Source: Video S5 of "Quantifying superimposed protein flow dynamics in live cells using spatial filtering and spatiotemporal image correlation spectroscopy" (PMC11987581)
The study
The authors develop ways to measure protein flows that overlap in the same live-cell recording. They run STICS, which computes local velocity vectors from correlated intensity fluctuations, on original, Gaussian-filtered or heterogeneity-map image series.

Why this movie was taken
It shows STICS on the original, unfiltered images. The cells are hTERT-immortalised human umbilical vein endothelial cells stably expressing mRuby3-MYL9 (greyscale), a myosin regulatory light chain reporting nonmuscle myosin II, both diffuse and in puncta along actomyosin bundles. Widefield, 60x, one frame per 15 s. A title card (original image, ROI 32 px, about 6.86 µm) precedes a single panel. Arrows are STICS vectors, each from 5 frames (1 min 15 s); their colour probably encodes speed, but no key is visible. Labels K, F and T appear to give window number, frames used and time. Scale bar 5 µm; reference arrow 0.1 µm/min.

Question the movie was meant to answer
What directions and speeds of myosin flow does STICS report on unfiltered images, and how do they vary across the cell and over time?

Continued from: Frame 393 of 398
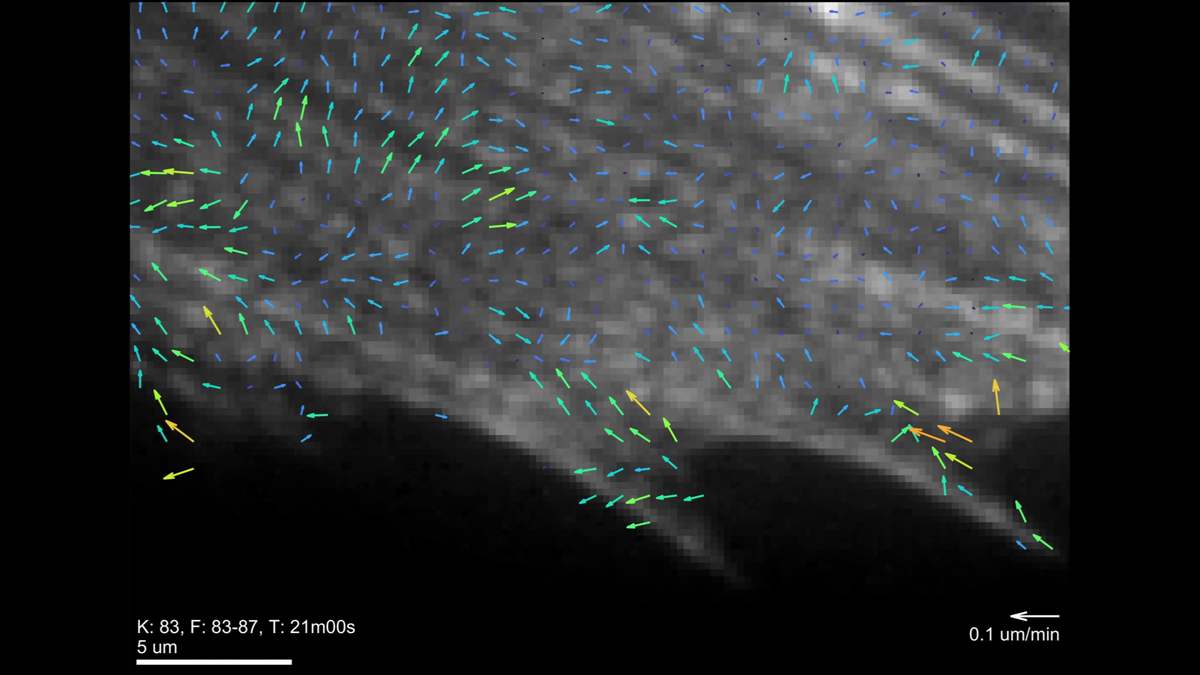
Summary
Nonmuscle myosin II filaments, reported by MYL9, pull on actin, so flow reflects contraction, resistance from anchored structures and filament turnover. The displayed windows cover 17 to 21 min, analysed first with 6.86 µm regions and then with 3.43 µm regions.

Inward flow recurs beside the margin's pointed process and along the neighbouring concave arc, waxing and waning at about 0.05-0.1 µm/min. The arc's margin really withdraws, by up to 0.7 µm next to the process. On the other side, the cell extends a faint, MYL9-poor sheet about 2 µm beyond the MYL9-rich patch between 17.25 and 19.5 min, while vectors nearby point outward; it then partly draws back. From 18.5 min the MYL9-dense boundary at the extreme far side retreats, by about 2 µm in total, and flow behind the patch turns inward by 19 min 45 s. The patch brightens about 6% until 17 min 45 s, then loses a third of its signal, while the interior gains about a fifth.

The oblique bundles keep their spacing but shift together about 0.3 µm away from the margin, mostly before 19 min. Local contraction against an anchored network is probable; force, adhesions and turnover were not measured.

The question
The movie answers this partly. STICS reports inward flow at the process and arc, direction-switching flow at the patch, and mostly slower, mixed flow in the interior. Typical speeds are 0.03-0.1 µm/min, with peaks near 0.13. These understate some movements: bundles shift at 0.15-0.2 µm/min where arrows read 0.02-0.05, and the faint sheet advances near 1 µm/min where arrows read at most 0.1.

Frames 134 and 176 show the patch side changing from outward to inward at 6.86 µm; frames 333 and 393 show patchier directions at 3.43 µm. Comparing 134 with 333, both at 18 min 30 s, shows that region size changes the patch result.

Uncertainty remains because displacements are mostly below one pixel per window, windows overlap, and the colour scale changes between windows. In the paper's whole-cell movie, all measured parts of the cell share an inward shift of 0.1-0.2 µm by 18 min, but the opposite side later moves little or the other way, so image drift explains only part of the inward shift.

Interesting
1. A MYL9-poor sheet advances about 2 µm in front of the patch while the dense myosin boundary next to it moves only 0.2 µm. In other cells, lamellipodia extend ahead of the myosin II-containing lamella (PMC2535565) and recover before myosin filaments reassemble (PMC3396643). I am confident that the faint signal spreads, less sure that it is new membrane, because MYL9 entering an existing sheet would look similar. A membrane or actin marker with Arp2/3 inhibition would test this.

2. The patch dims as flow behind it turns inward and the nearby boundary retreats. Bleaching is unlikely, because bundles hold their brightness and the interior brightens. Disassembly, spreading or a local focus change could all contribute. Photobleaching recovery and TIRF would help separate these.

3. Inward flow concentrates on the arc-facing side of the process and at the base of a second process at the arc's far end. The dim webs beside both processes lose about half their signal, so withdrawal of thin webs between anchored tips may create much of this flow. I am sure of the dimming, less of the cause. Image paxillin alongside MYL9, inhibit ROCK, and cut the arc with a laser to measure recoil.

